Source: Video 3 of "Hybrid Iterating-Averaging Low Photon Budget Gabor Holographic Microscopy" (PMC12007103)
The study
The authors develop and compare numerical methods for reconstructing phase images from in-line holograms, including holograms recorded with very little light. They concentrate on two disturbances: camera shot noise and the "twin image" inherent in in-line holography.

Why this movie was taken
It is one of six time-lapses of live, moving human spermatozoa, covering two camera exposure times and three reconstruction methods. This one is the longer exposure (4 ms, high photon budget), reconstructed by Gabor averaging (GA), in which holograms are numerically propagated back to the object plane and averaged. The cells are label-free; grey level represents optical phase delay, not a fluorescent marker. Single panel. A microscope with a 20X 0.46 NA objective recorded red, green and blue laser holograms (635, 532 and 450 nm) simultaneously on a colour camera; each frame combines all three. 300 frames at 90 frames per second; the printed clock runs from 00:00 to 03:32 s, read as seconds and hundredths (about 3.3 s). Scale bar 20 µm.

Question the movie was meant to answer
How do moving sperm cells, their tails and the surrounding background appear over time with this reconstruction method at this exposure?

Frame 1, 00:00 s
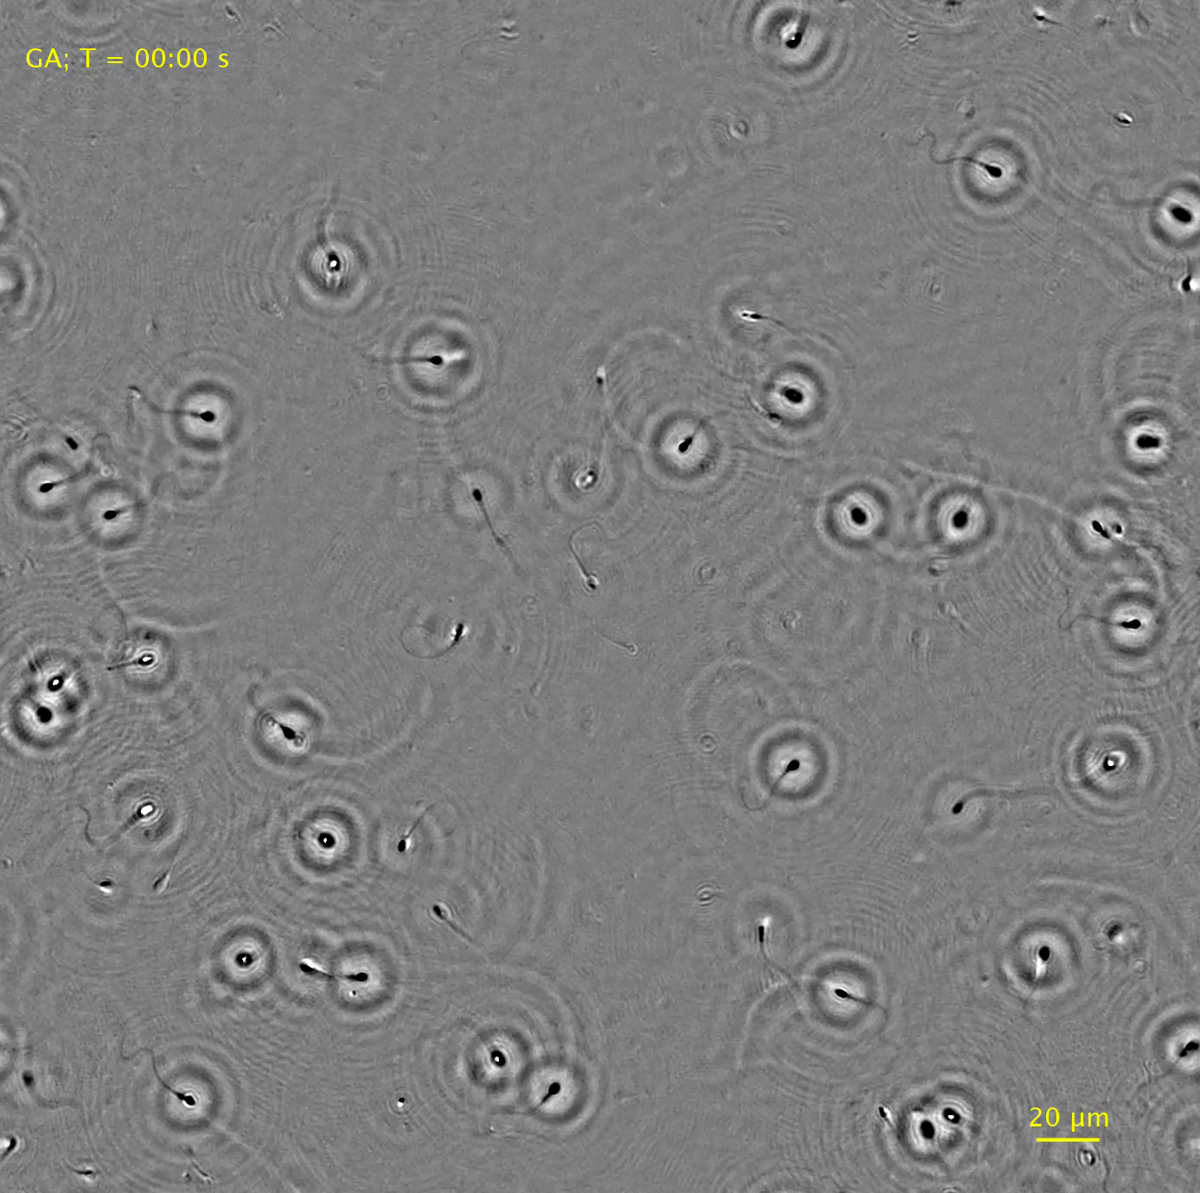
These are live human spermatozoa, several dozen in fluid, each built to carry a paternal genome. The head packs DNA tightly around protamines beneath an acrosomal cap, the midpiece holds mitochondria, and the flagellum contains a 9+2 axoneme. From other work, dynein motors burn ATP to slide the microtubule doublets, and regulated sliding becomes bending waves, often at about 10–20 beats per second, that push the cell head-first. At 90 frames per second, each beat should span several frames. The movie tests whether averaged holograms can show both the dense heads and the far thinner tails against a background disturbed by twin images.

Contrast comes from optical delay, so the compact heads, roughly 4–5 µm long, stand out strongly while the flagella are faint and fade toward their tips. Tail shapes already differ: some are nearly straight, others curve or hook at the far end, and one left of centre bends back in a wide loop. These could be different beat phases or, for the loop, a bent or coiled tail; one frame cannot tell. Heads appear oval, narrow or bright-centred, probably because the cells differ in roll and depth, although the concentric rings are diffraction and twin-image residue, not cell structure. Motility cannot yet be judged.

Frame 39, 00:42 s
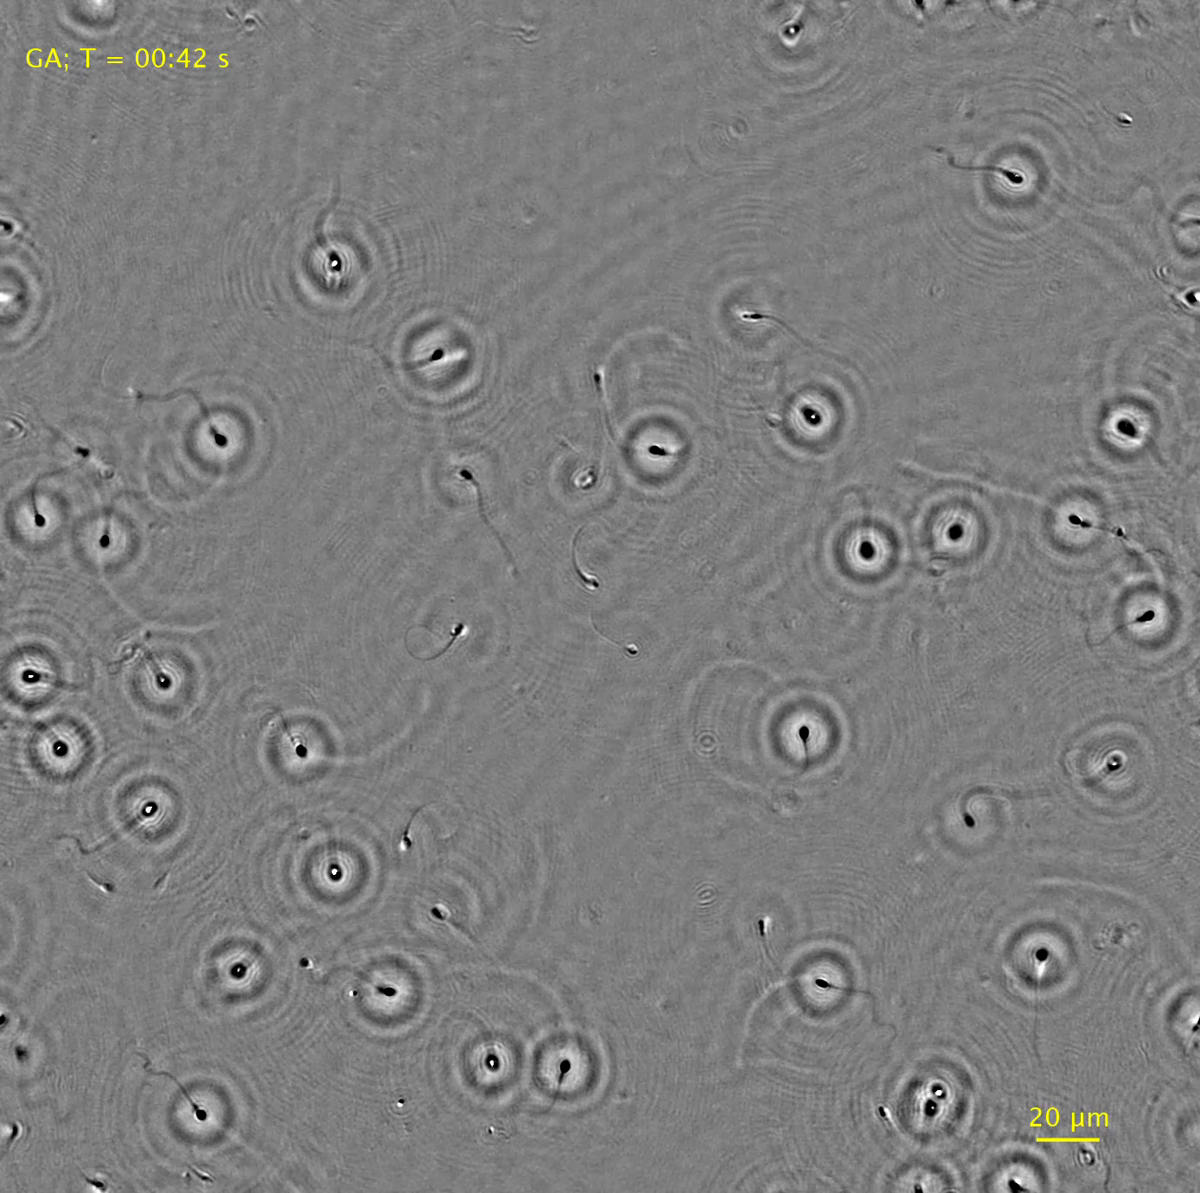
Many of these sperm are motile, so axonemal bending is now visibly turned into head-first propulsion. At low Reynolds number a cell stops almost as soon as thrust does, so sustained displacement implies dynein is working throughout. Several heads advance about 6–11 µm in 0.42 s, or roughly 15–27 µm/s net, away from their trailing flagella; two overlapping cells at the left margin separate from about 10 to 25 µm.

The flagella change shape between moments and heads swing about their paths, as expected when lateral tail forces yaw the cell. Some heads also switch repeatedly between dark and bright-centred, probably through rolling or small depth changes, not altered DNA packing.

Other cells stay put. The looped tail left of centre stays an open curve and only slowly tightens, so a lasting bend or coil now fits better than a fast beat phase. In contrast, a central cell holds its head nearly still while its curved tail opens and closes about every 0.16 s, which suggests an active flagellum on a head stuck to the glass.

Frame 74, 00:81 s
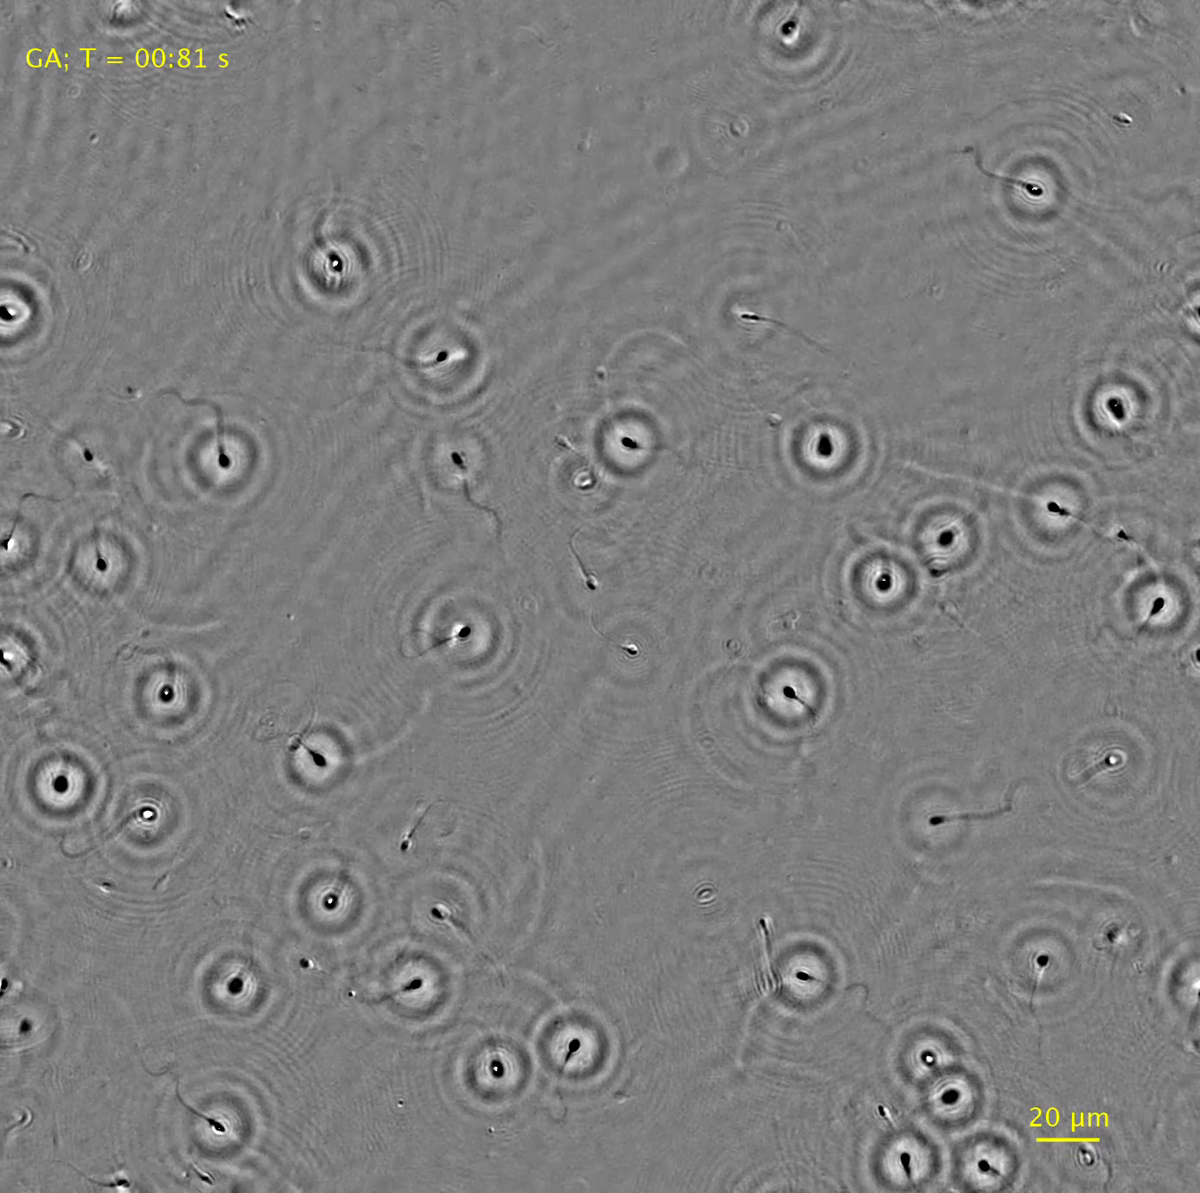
Dynein-driven thrust persists in the swimmers, and their beats now steer them along curves. Many paths turn about 20–40° within 0.39 s, some clockwise and some counterclockwise as viewed, while a few stay nearly straight. Because drag dominates, a beat biased to one side bends the path at once; in other recordings, asymmetric and nearly planar beats give circular paths [PMC8249298]. One sperm, lower in the centre, covers about 13 µm while turning. The overlapping pair near the scale bar separates to about 14 µm, so they were crossing, not stuck together.

At lower right, the sperm with the hooked tail makes one slow stroke: the hook opens, the flagellum bends the other way, then nearly straightens with a distal bend, leaving its head about 10 µm from where it was.

Beating does not guarantee progress: at lower left, one flagellum keeps changing shape while its head alternates between bright and dark centres and ends almost where it began. This suggests a weak beat or tethering, with rolling or depth changes. The looped tail closes smoothly into a self-crossing loop as its head turns and its rings strengthen; slow rolling or slow active bending could do this.

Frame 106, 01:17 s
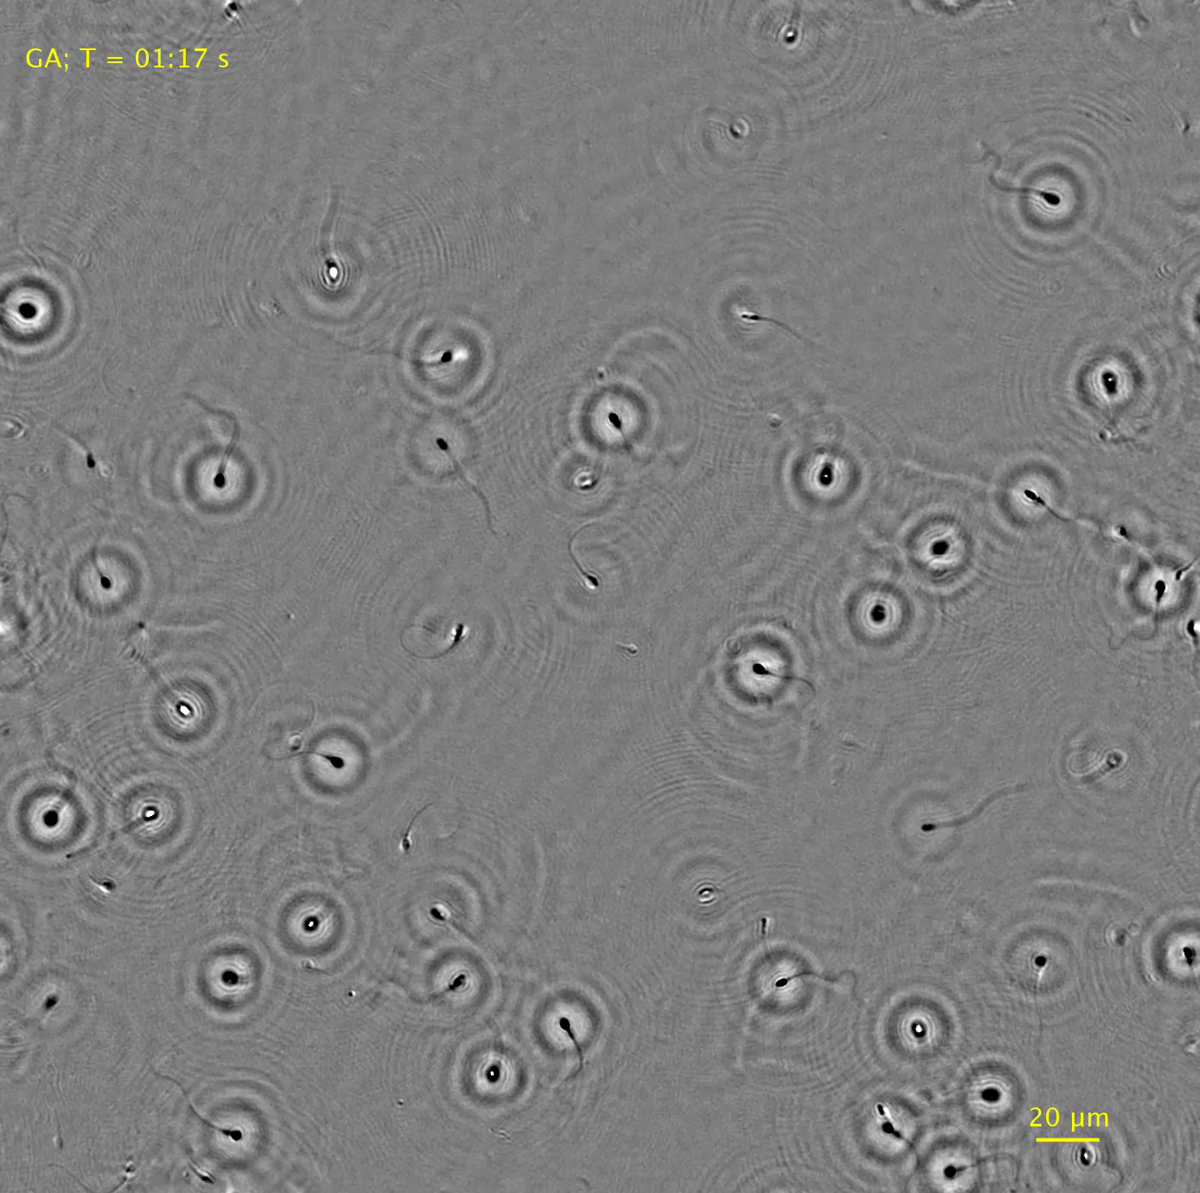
Dynein-driven thrust keeps the swimmers moving at similar net speeds, roughly 15–35 µm/s, and their paths keep curving the same way as before. The sperm right of centre advances about 12 µm while turning about 30°, its tail curving behind the head; a persistent one-sided bias in its beat probably causes this. The two heads nearest the scale bar part from about 14 to 31 µm, consistent with independent swimmers.

At lower left, the bright-centred head swings about 5–6 µm aside and returns while its flagellum keeps changing shape. That reversal favours a restrained cell over merely weak thrust. The distal flagellum sweeps and curls freely, so the restraint more probably lies at the head, stuck to or pushing against glass. The central cell's tail opens and closes repeatedly, about every 0.12–0.16 s, around a fixed head, strengthening the case for adhesion there.

The looped tail reopens gradually as the rings around its head fade, and the head stands more upright. Head and tail change together over a few tenths of a second, which fits slow rolling of a coiled cell or slow active bending without progress.

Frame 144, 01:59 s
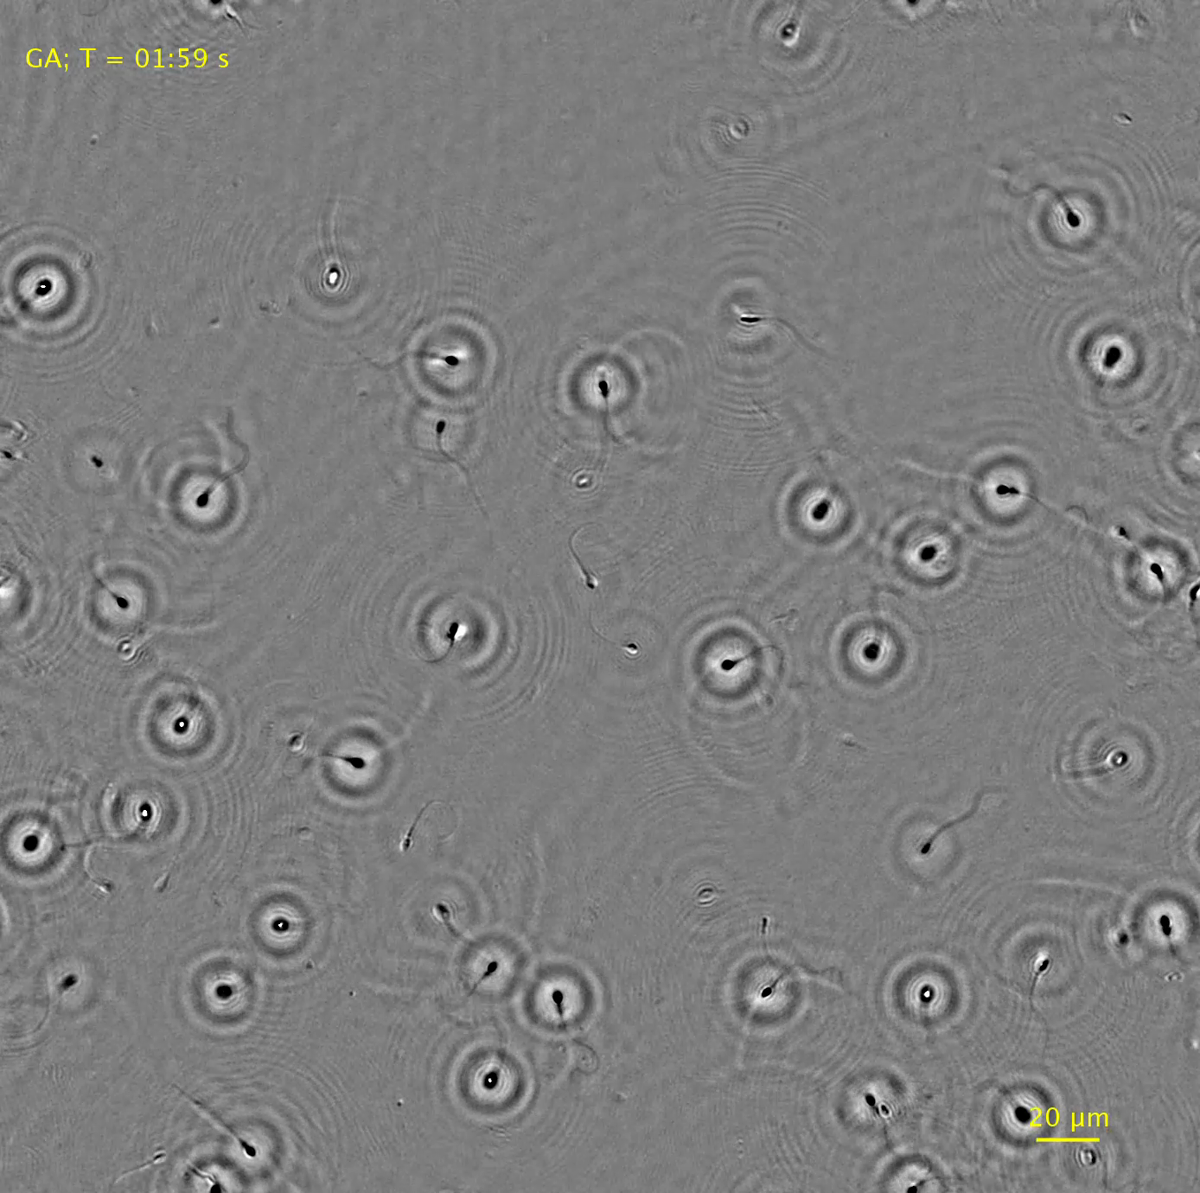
Dynein-driven thrust continues at about the same pace, with followed swimmers gaining roughly 6–13 µm in 0.42 s (about 15–30 µm/s net). The slower swimmer at lower left shows how a beat becomes a path: its head points alternately to either side of its direction of travel, yet it still advances about 6–7 µm. Alternating bends probably push the head sideways in turn, and those yaws nearly cancel while forward thrust adds up.

The bright-centred head at lower left swings about 5–6 µm and returns again as its free tail sweeps and curls, strengthening the case that the head is held back. At lower right, the cell with the slow hooked tail does make progress: its head curls back toward the tail, then the hook opens within about 0.06 s and carries the head forward, for a net gain of about 7 µm. Thrust here seems to come in slow, separate strokes.

The looped tail stays open for most of the interval, then tightens into a rounder curve as rings around its head strengthen, probably through slow rocking or rolling with or without active bending.

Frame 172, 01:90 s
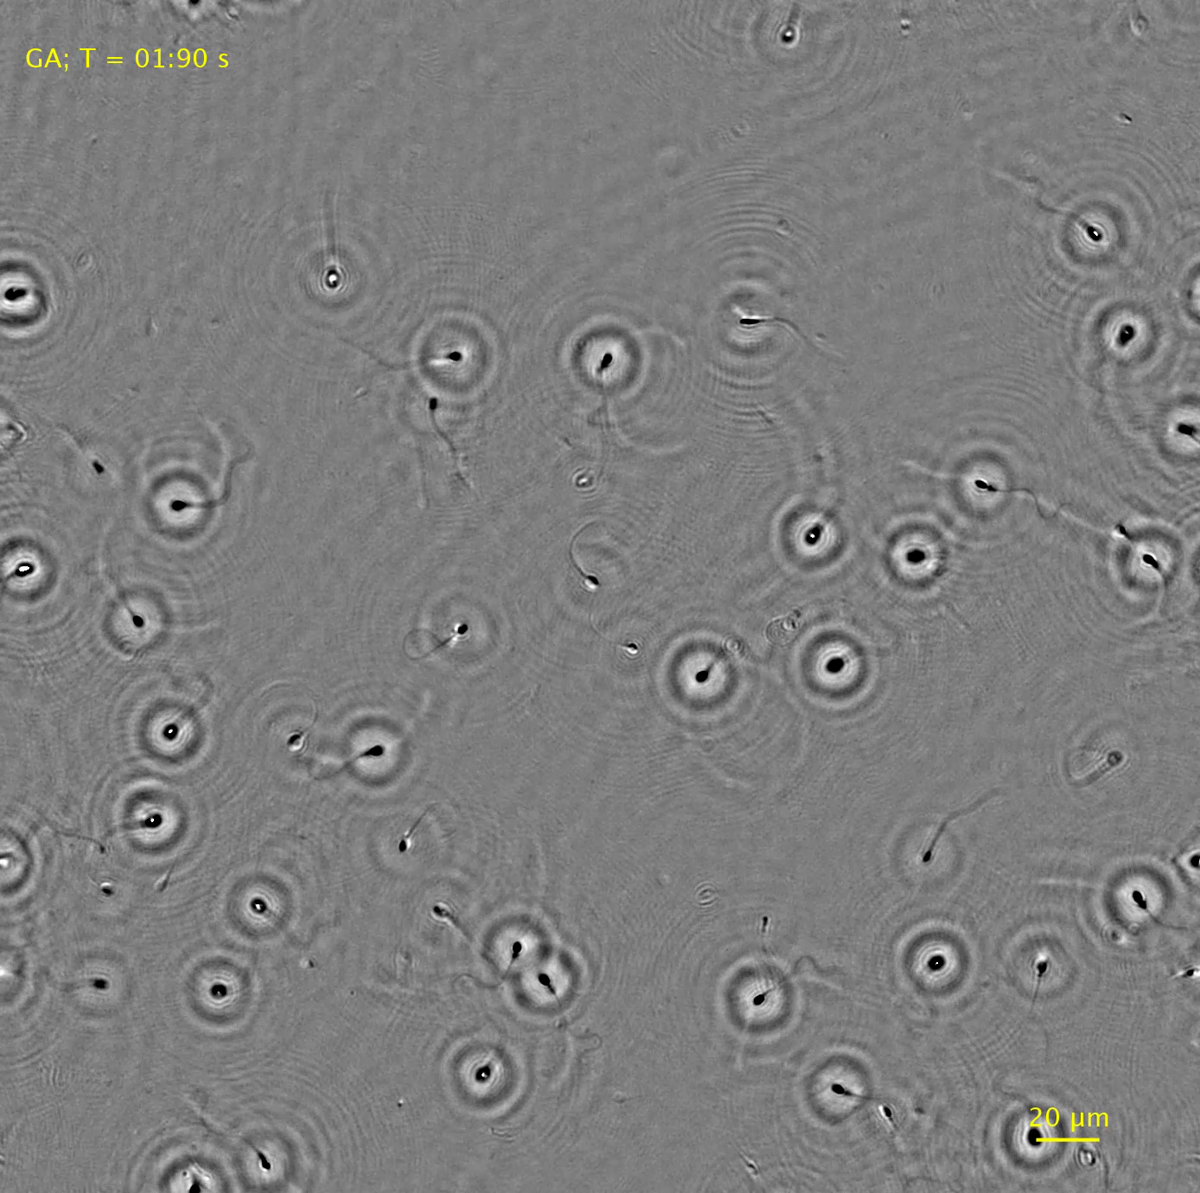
Dynein-driven thrust keeps the swimmers moving at about 20–40 µm/s net. At lower right, two heads previously almost superimposed are now about 17 µm apart: one swims away by about 11 µm with its tail trailing back past its neighbour, which hardly moves. They therefore crossed without sticking. Lower in the centre, two swimmers converge from about 23 to 13 µm, but their independent headings give no reason to infer attraction.

Anchored cells are beating too. The central sperm's tail opens and closes around a fixed head about every 0.1–0.14 s. At right, another cell's tail alternates between a rounded loop and a narrow hairpin about every 0.13 s while its head barely shifts. These are repeated beat cycles, about 7–9 per second, so both axonemes cycle at a swimmer-like tempo and thrust probably goes into straining an attachment.

The looped tail works far more slowly: over the whole interval it closes from a rounded open curve into a self-crossing loop while the rings around its head fade. The head moves only about 2 µm, so slow rolling or slow active bending remain possible.

